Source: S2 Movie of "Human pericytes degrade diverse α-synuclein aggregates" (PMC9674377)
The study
The authors expose cultured primary human brain pericytes (vascular mural cells) to five structurally different fibrillar forms of α-synuclein, the protein that aggregates in Parkinson's disease, and follow the cells and the protein over time.

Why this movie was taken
It is one of a set of live recordings, one per fibril type. Here pericytes were treated for 4 h with 100 nM "Ribbons" (human wild-type α-synuclein assembled in low-salt buffer and fragmented by sonication) tagged with the dye ATTO-647, then washed and filmed in an incubator microscope with a 20x objective. Left: red fluorescence alone, taken to be the tagged α-synuclein. Right: the same field, red over a greyscale transmitted-light image. The printed clock runs from 00:00 to 120:00 (hours:minutes). The methods state one image every 5 min; the interval in this file appears longer and many frames are repeats. The scale bar length is not given, nor is the donor of these cells.

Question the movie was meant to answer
Where is the tagged α-synuclein relative to the cells, does its distribution or brightness change over time, and how do the cells behave meanwhile?

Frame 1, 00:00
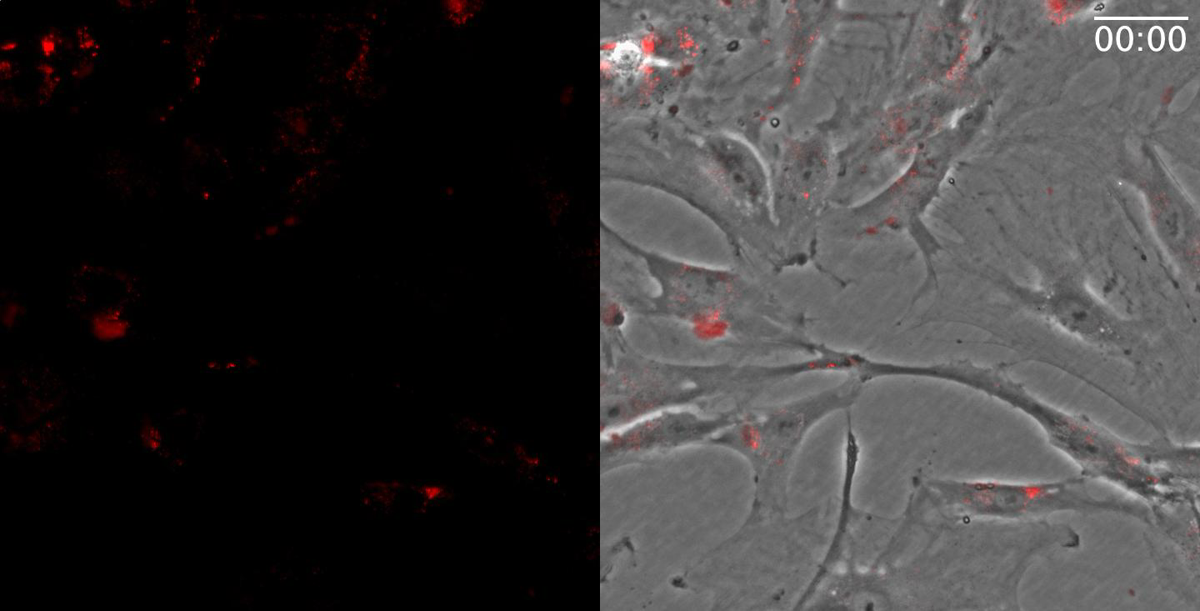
Brain pericytes wrap capillaries, where they help regulate blood flow and the blood-brain barrier, and they take up material from their surroundings. In several other cell types, α-synuclein fibrils bind heparan sulphate at the surface before internalisation (PMC5566500). Earlier work on fixed human brain pericytes found that they take up Ribbons and degrade them through lysosomes (PMC9569325). This experiment supplies one 4 h pulse of Ribbons, washes it away, and asks whether pericytes hold, move, share or clear that load over five days. ATTO-647 reports the dye, so a fading signal could mean degradation, release, dilution by division or bleaching, and a lasting one need not mean intact fibrils.

At the start, the pericytes are spread and attached, some broad and flat, others drawn into spindles with long processes that touch neighbours. They have already captured fibrils: the label sits as grains and clumps over cell bodies, while the open substrate between them is almost bare. In the spindle-shaped cell of the close-up, label flanks the nucleus and gathers in a dense clump near one end of it, as expected for late endosomes and lysosomes, though this view cannot exclude surface-bound fibrils. Another cell carries a large, smooth clump just beside its faint ring of grains; its texture suggests an aggregate or debris rather than vesicles. Loading is uneven: a flat neighbour carries almost none, whereas a rounded, phase-bright cell, possibly stressed, dying or dividing, lies among very bright clumps.

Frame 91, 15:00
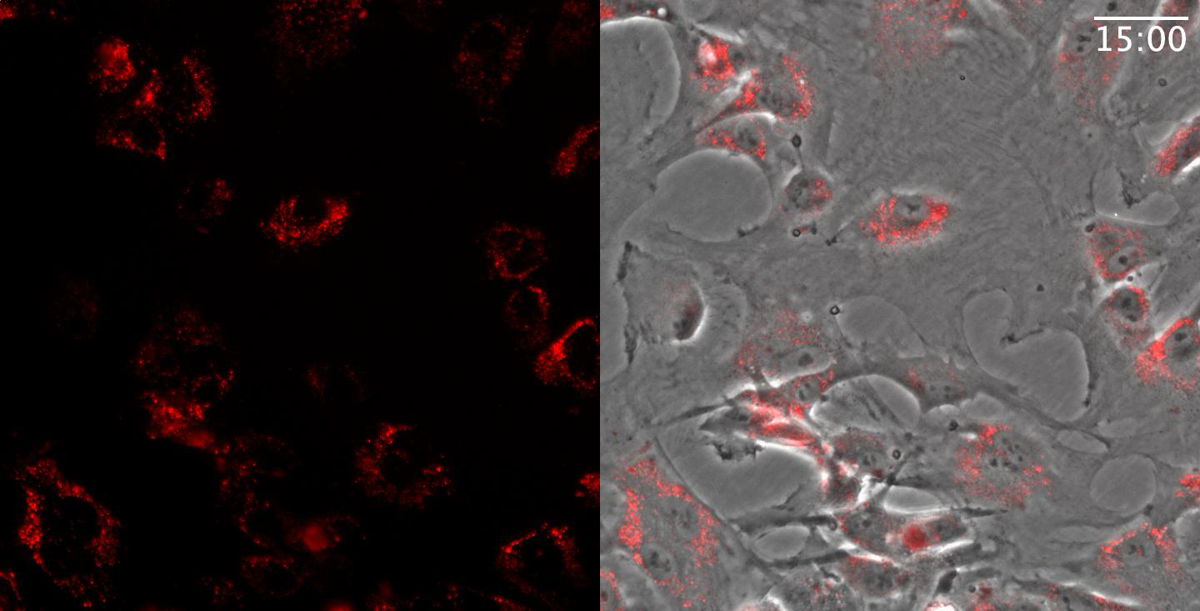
The pericytes are gathering their fibril load around the nucleus, crawling vigorously and dividing. By 02:40 many cells carried grains ringing a label-poor nucleus, and by 15:00 this is the usual pattern. The rings travel with their cells, which favours internalised cargo, probably carried by dynein along microtubules into late endosomes and lysosomes. The label also brightened, more than threefold in the first four hours. The smooth clump was bright from the start and did not rise in step, so stronger illumination is an unlikely cause. Packing into fewer compartments, uptake of residual surface clumps, dye unquenching or better focus remain possible. Nothing yet indicates clearance.

Division already passes cargo on. A loaded cell rounds by 05:40, is two touching bodies with nearly equal label at 06:00 and respreads as two cells by 06:20. A cell in the lower cluster does the same by 06:40. A third, at the left, becomes a dumbbell at 11:20 and two cells at 11:40, one carrying about three times the label of the other. The rounded cell near the top, by contrast, stayed phase-bright past seven hours, too long for ordinary mitosis, so it was probably dying.

Bare substrate widened as cells drew apart by 10:00, then spreading lamellae covered much of it. The smooth clump parts from its first cell near 04:40, when that cell pulls away, and stays among other cells.

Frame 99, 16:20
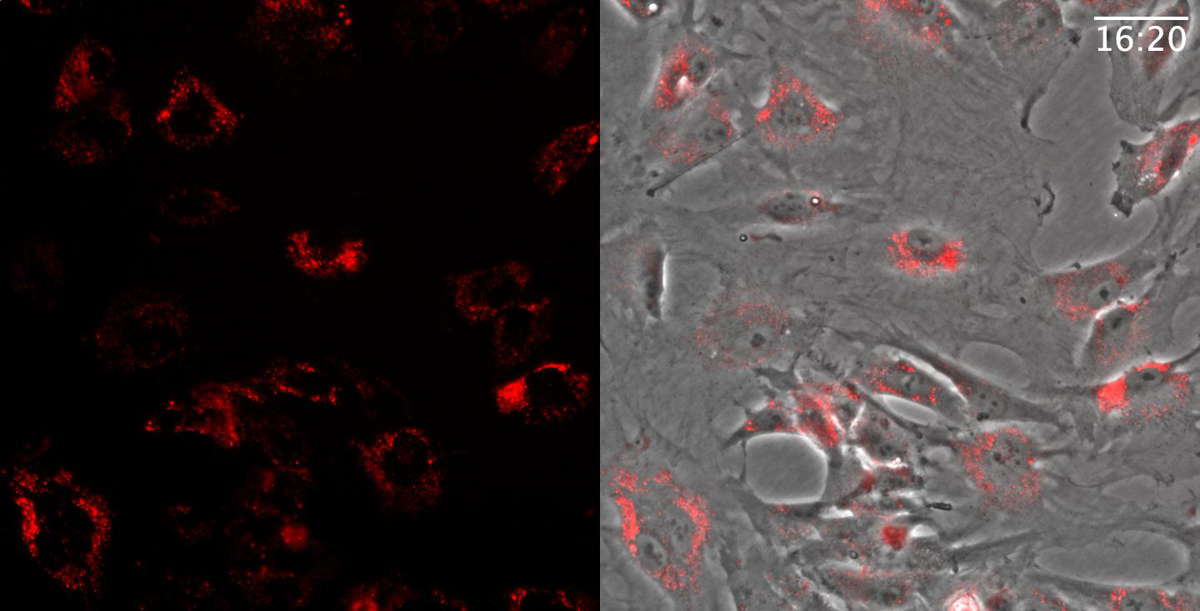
The pericytes keep remodelling their sheet and carry their fibril load with them. Lamellae close the kidney-shaped gap near the middle to a small oval by 16:20, while cells elsewhere pull apart, opening a large bare area by 15:20. Actin-driven spreading and actomyosin contraction probably alternate like this in such motile mural cells.

Within cells, the load is being repositioned. In one isolated cell the grains form a dense crescent on one side of the nucleus, and in another, label along the cell edge packs into a dense mass at one end by 15:40 and stays there. This suits lysosomes clustering near the centrosome or being swept along as the cell changes shape; the film cannot separate these.

A loaded cell leaves the crowded cluster and slides alongside a lightly loaded spindle cell, keeping its grains. The neighbour stays dim, so contact brings no obvious transfer within the hour, though small exchanges would be missed. Clearance is still not evident.

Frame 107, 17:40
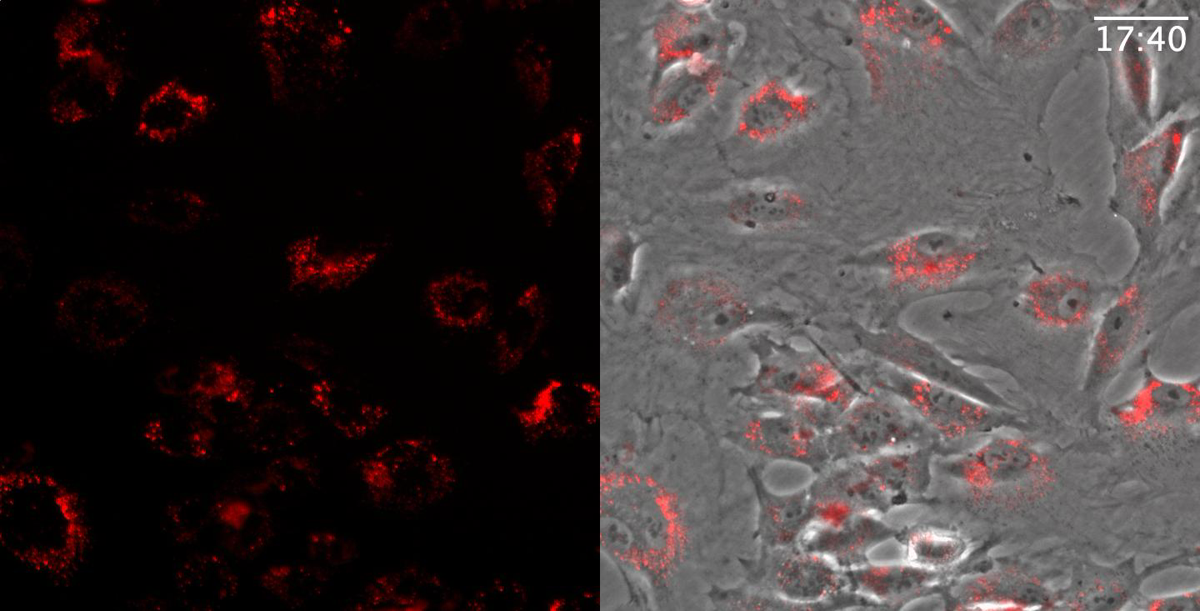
The pericytes are separating and rearranging, and each keeps its own fibril load. Two cells that overlapped at 16:20 have let go by 17:20. One draws its label into a tighter ring around the nucleus, while the other narrows into a spindle with grains strung along it. Lightly loaded neighbours stay dim, including the spindle cell still beside its loaded partner, so bulk transfer remains unsupported.

The dense mass I described as staying at one cell end loosens after 17:00 into a lobed crescent beside the nucleus. It is therefore probably a cluster of movable vesicles rather than one solid aggregate. Elsewhere a cell gathers a dispersed ring into a patch on one side of its nucleus. Shape change and microtubule transport could both do this.

Lamellae shrink the round hole in the cluster and narrow the large bare area. Below the cluster, a phase-bright cell turns irregular at 17:20, then oval; mitosis and blebbing from stress are both possible. Clearance is still not evident.

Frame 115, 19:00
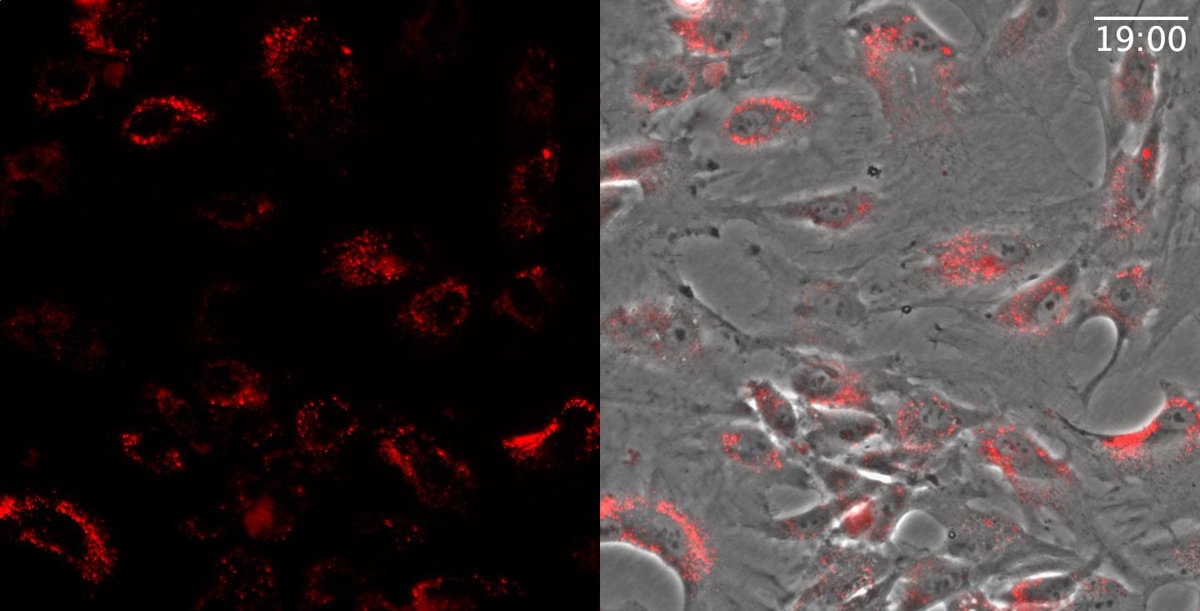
The pericytes are changing shape quickly, and their fibril-bearing compartments follow. The lightly loaded spindle cell broadens by 18:20, appears to withdraw its long tail by 18:40 and flattens above the cluster. It stays dim after prolonged contact, further weakening bulk transfer. Its loaded partner relaxes from an elongated form, and two groups of grains close into a ring around its nucleus. A neighbour does the reverse: it narrows, stretching its one-sided patch into a band along the nucleus. The central cell gathers its grains to one side of the nucleus around a denser spot, probably vesicles clustered near the centrosome.

Retraction opens new bare areas, including one beside the large, heavily loaded cell, while lamellae close the gap above the cluster. The phase-bright cell is no longer rounded by 18:00. That favours transient contraction or late division over death, but I cannot identify two daughters. The total load shows no clear fall.

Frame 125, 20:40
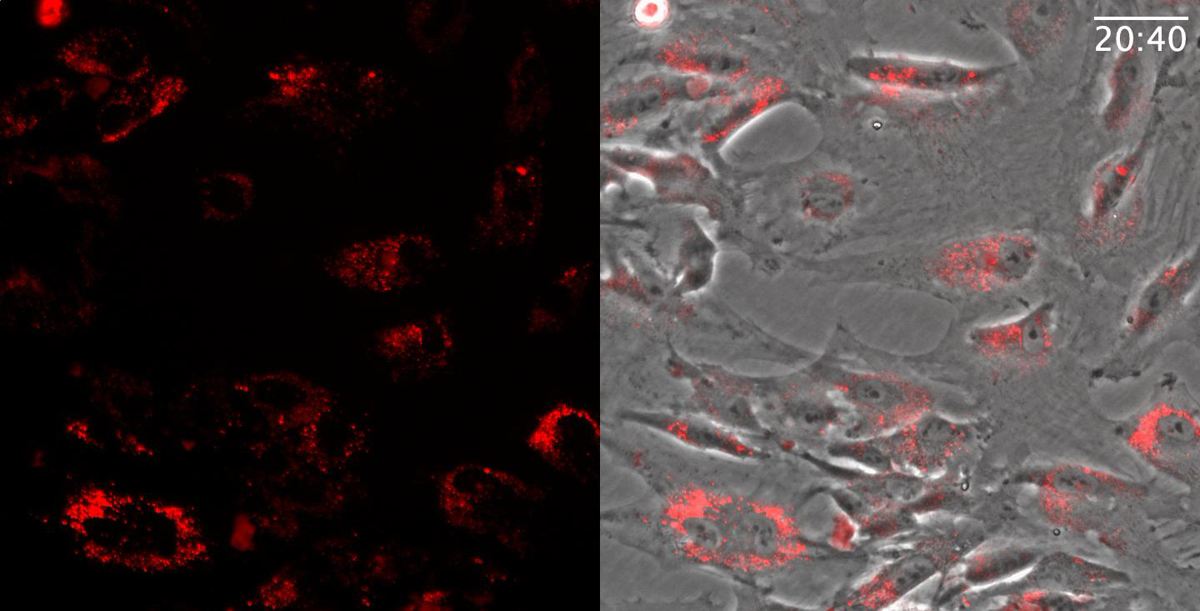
The pericytes are still contracting and respreading, and their fibril-bearing compartments deform with them. The large, heavily loaded cell comes fully into view from 20:00, its former crescent now part of a ring around what look like two nuclei, with grains between them. It is probably binucleate, from failed cytokinesis or fusion, though two overlapping cells remain possible.

A very dim, flat cell narrows from 20:00, pulls out long processes by 20:20 and then recoils to one side by 20:40, leaving broad bare substrate; this probably reflects actomyosin contraction releasing adhesions. A loaded cell near the top narrows into a spindle within the last 20 minutes, drawing much of its label into a band, while faint grains persist beside it, perhaps in a thin lamella.

Another cell in the cluster is rounded at 20:00 but not at 20:20, without identifiable daughters. The smooth labelled body beside it, unlike the granular cargo elsewhere, may be a cell remnant. Overall clearance is still not evident.

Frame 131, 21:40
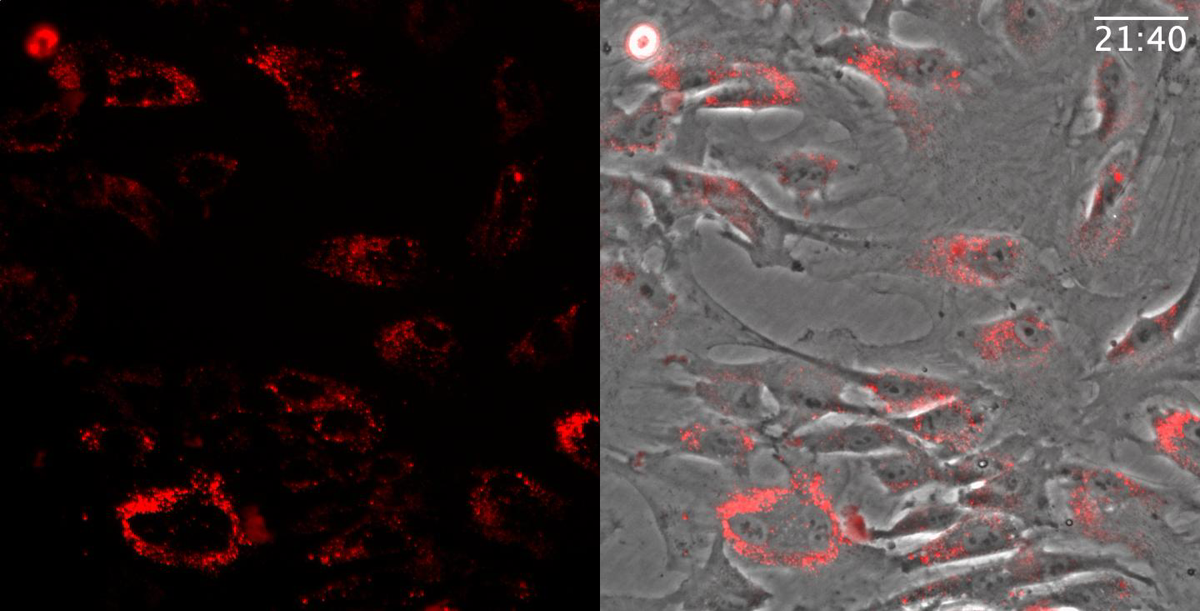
The pericytes are mostly respreading after contraction, and their fibril-bearing vesicles relax with them. The spindle cell near the top starts to widen by 21:00 and is broad by 21:20. Its band opens into a fan of grains beside the nucleus, with fainter grains trailing into thin cytoplasm, which supports the earlier lamella reading. The dim cell that recoiled re-extends, sending a long process along the upper margin of the bare area by 21:40. Such rapid reversal suggests cycles of actomyosin tension and adhesion rather than injury.

The large, heavily loaded cell shifts toward the smooth labelled body and packs its grains into a tighter ring, with a small cluster bulging from one corner. The two apparent nuclei remain inside this single moving ring, favouring one binucleate cell over two overlapping ones. The smooth body is now close beside it, but engulfment is not visible. In the cluster, two adjacent cells show distinct perinuclear rings, again without obvious bulk transfer. Clearance is still not evident.

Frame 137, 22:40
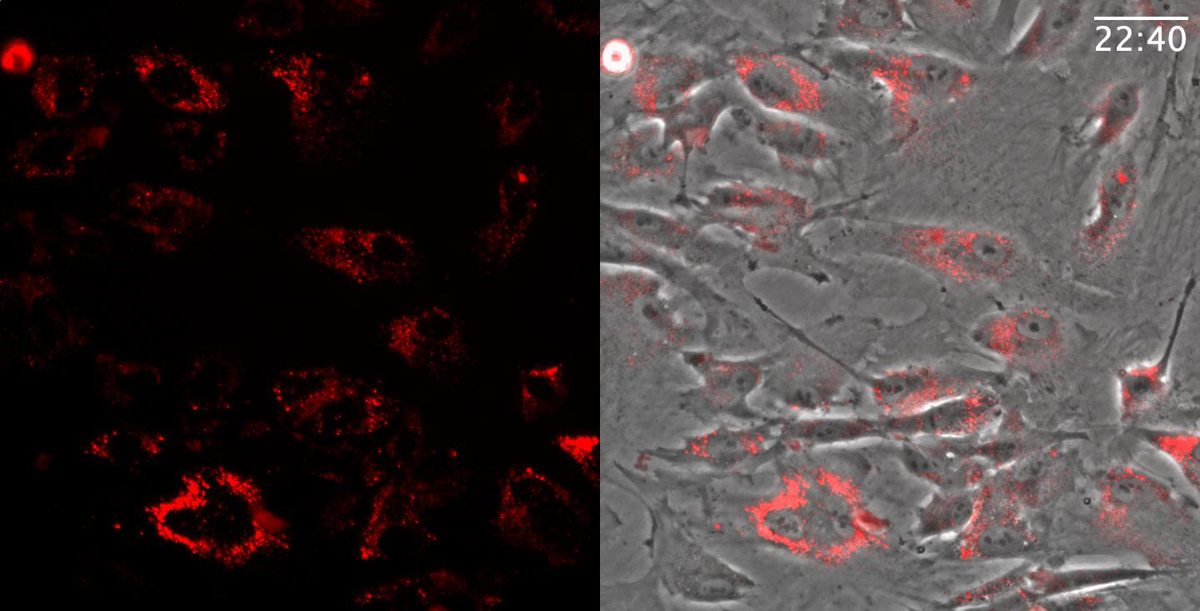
The pericytes are again mixing spreading with abrupt contraction, and their vesicles redistribute accordingly. Near the right margin, a loaded spindle cell shortens within the last 20 minutes into a compact, phase-bright body still tethered by a long, thin process. Its dim, stretched label packs into a bright patch, so this local brightening probably reflects vesicle crowding in a thicker cell, not new uptake. Actomyosin contraction is likely; early mitotic rounding remains possible.

In the lower cluster, narrow cells flatten, and one now shows a band of grains along one side of its nucleus. Lamellae squeeze the central bare area into a two-lobed gap.

The large, apparently binucleate cell advances against the smooth labelled body. Its corner cluster spreads into the ring, while grains extend along the body's lower side. This could be wrapping or simple overlap, but the body stays smooth and outside the ring, so engulfment is unproven. The two neighbouring rings now overlap, leaving ownership of the grains between them unclear. Clearance is still not evident.

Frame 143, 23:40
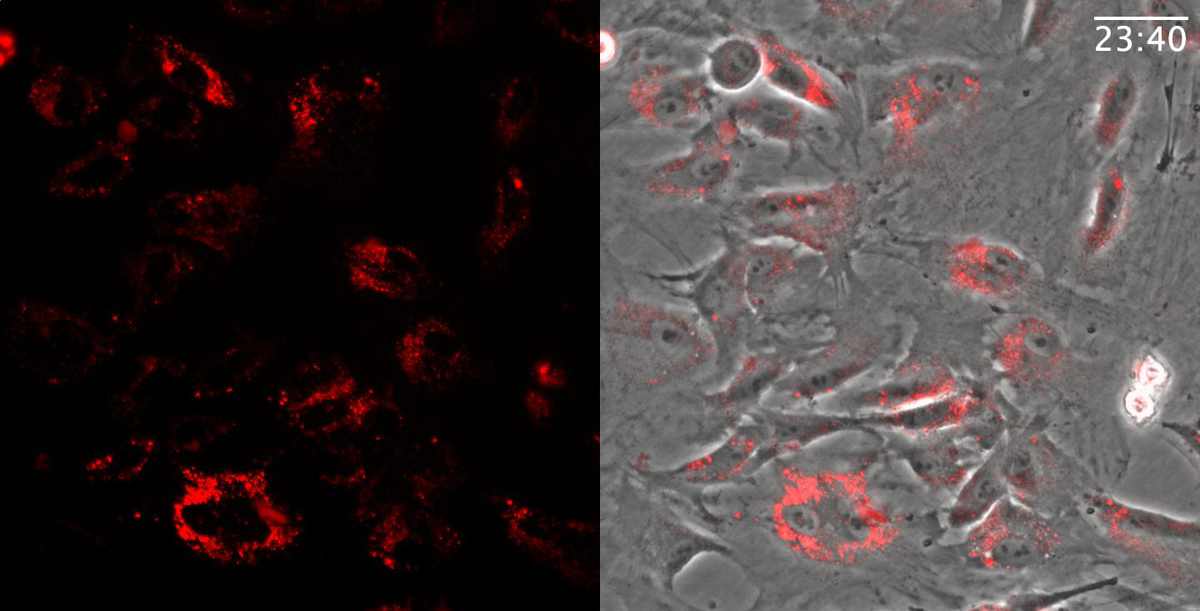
One pericyte appears to divide, passing its fibril load to two daughters. The tethered cell I thought was probably just contracting was more likely entering mitosis: it becomes rounder by 23:00, is a sphere by 23:20, and by 23:40 is two touching, phase-bright bodies. Their irregular edges suit the cortical blebbing common around cytokinesis; apoptotic fragmentation remains possible until they respread. Both bodies carry label, the upper one more brightly, so inheritance may be unequal, although thickness and focus also affect brightness. Division would dilute the load per cell without degrading it.

Near the top, a lightly loaded cell flattens by 23:20 and is spherical by 23:40, possibly also entering mitosis.

The large, apparently binucleate cell moves further over the smooth body, which now overlaps the ring beside one nucleus. This strengthens the case for overlap or wrapping, but internalisation is unproven. The central cell packs its grains more tightly against its nucleus, and lamellae close the two-lobed gap. Overall clearance is still not evident.

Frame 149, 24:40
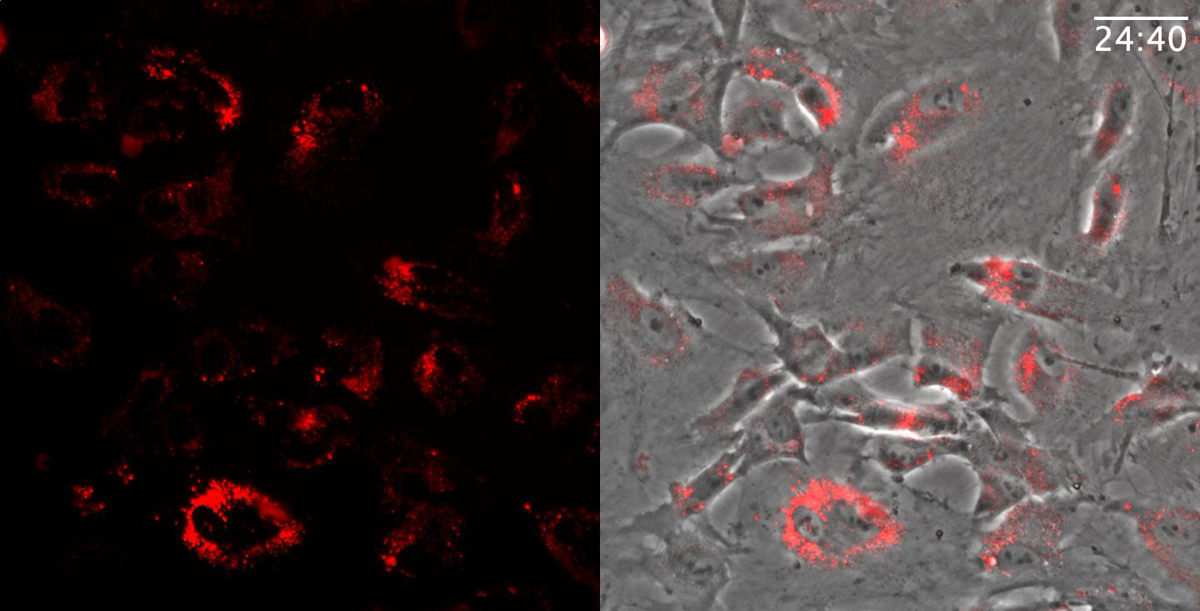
The dividing pericyte re-enters interphase-like spreading with its fibril load. Its two bodies stay rounded together at 24:00, then flatten by 24:20 and extend label across respread cytoplasm by 24:40. Recovery argues against apoptotic fragmentation and supports division, although the crowded margin hides whether two separate daughters remain. Near the top, the rounded, lightly loaded cell looks lobed at 24:00 and is flattened by 24:20, consistent with another division but without clear daughters.

The central cell is polarising: it withdraws its long tail, extends cytoplasm on the opposite side, and keeps its packed grains behind the nucleus. The cell below it spreads a broad lamella with its grains on the lamella side of the nucleus. Vesicle clustering therefore need not mark one fixed end of a moving cell.

Two overlapping cells in the cluster part, each keeping a distinct patch, which again gives no sign of bulk transfer. The binucleate cell still overlaps the smooth body. Overall clearance is not evident.

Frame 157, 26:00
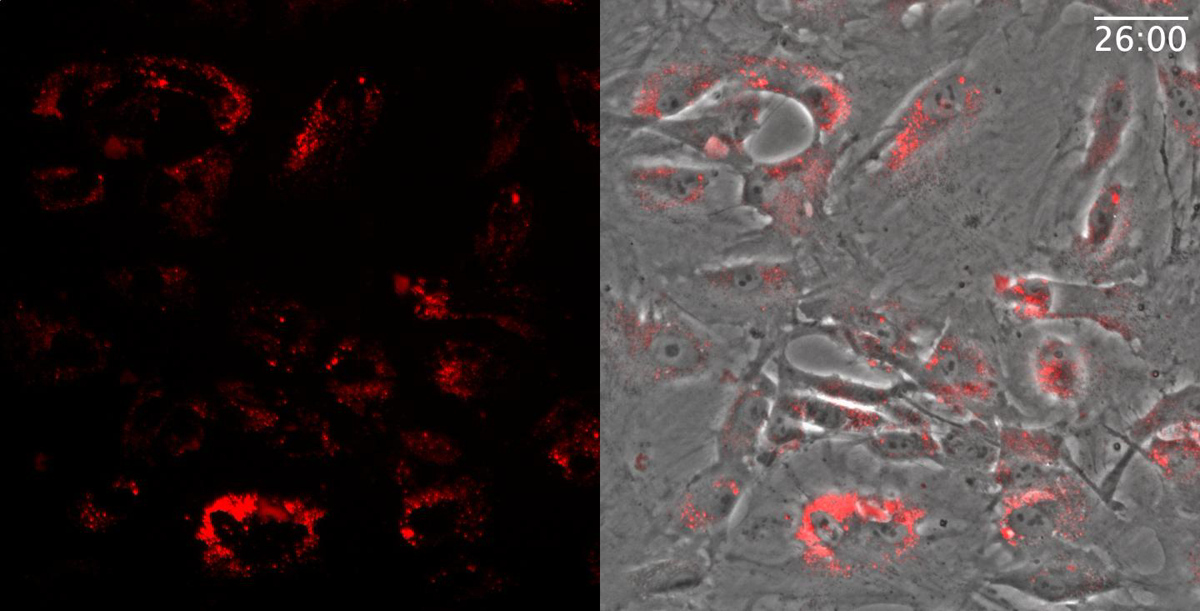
A lightly loaded pericyte in the middle cluster rounds up, and division is possible but not shown. It is round by 25:00, a small, very refractile sphere with diffuse label at 25:20, lumpy at 25:40, and no longer rounded at 26:00. Two small cells with grains then lie nearby, but the nucleus of one was already beside the rounding cell at 25:00, so they cannot both be assigned as its daughters. Blebbing around cytokinesis would fit, and so would a dying cell that shrinks and detaches.

The central cell's rear contracts, and its packed cluster breaks into lobes around the nucleus. A smoother labelled piece is left at the trailing tip; it could be a retracting tail or a shed fragment, so release is unproven. The cell below it shifts its grains from beside the nucleus to beneath it, ringed by a broad, nearly grain-free lamella.

The binucleate cell now has the smooth body, phase-bright from 25:20, set within its ring with grains at both ends. This strengthens the case for wrapping, but overlap remains possible. Near the top, a cell narrows and its grains line up along it. Overall clearance is still not evident.

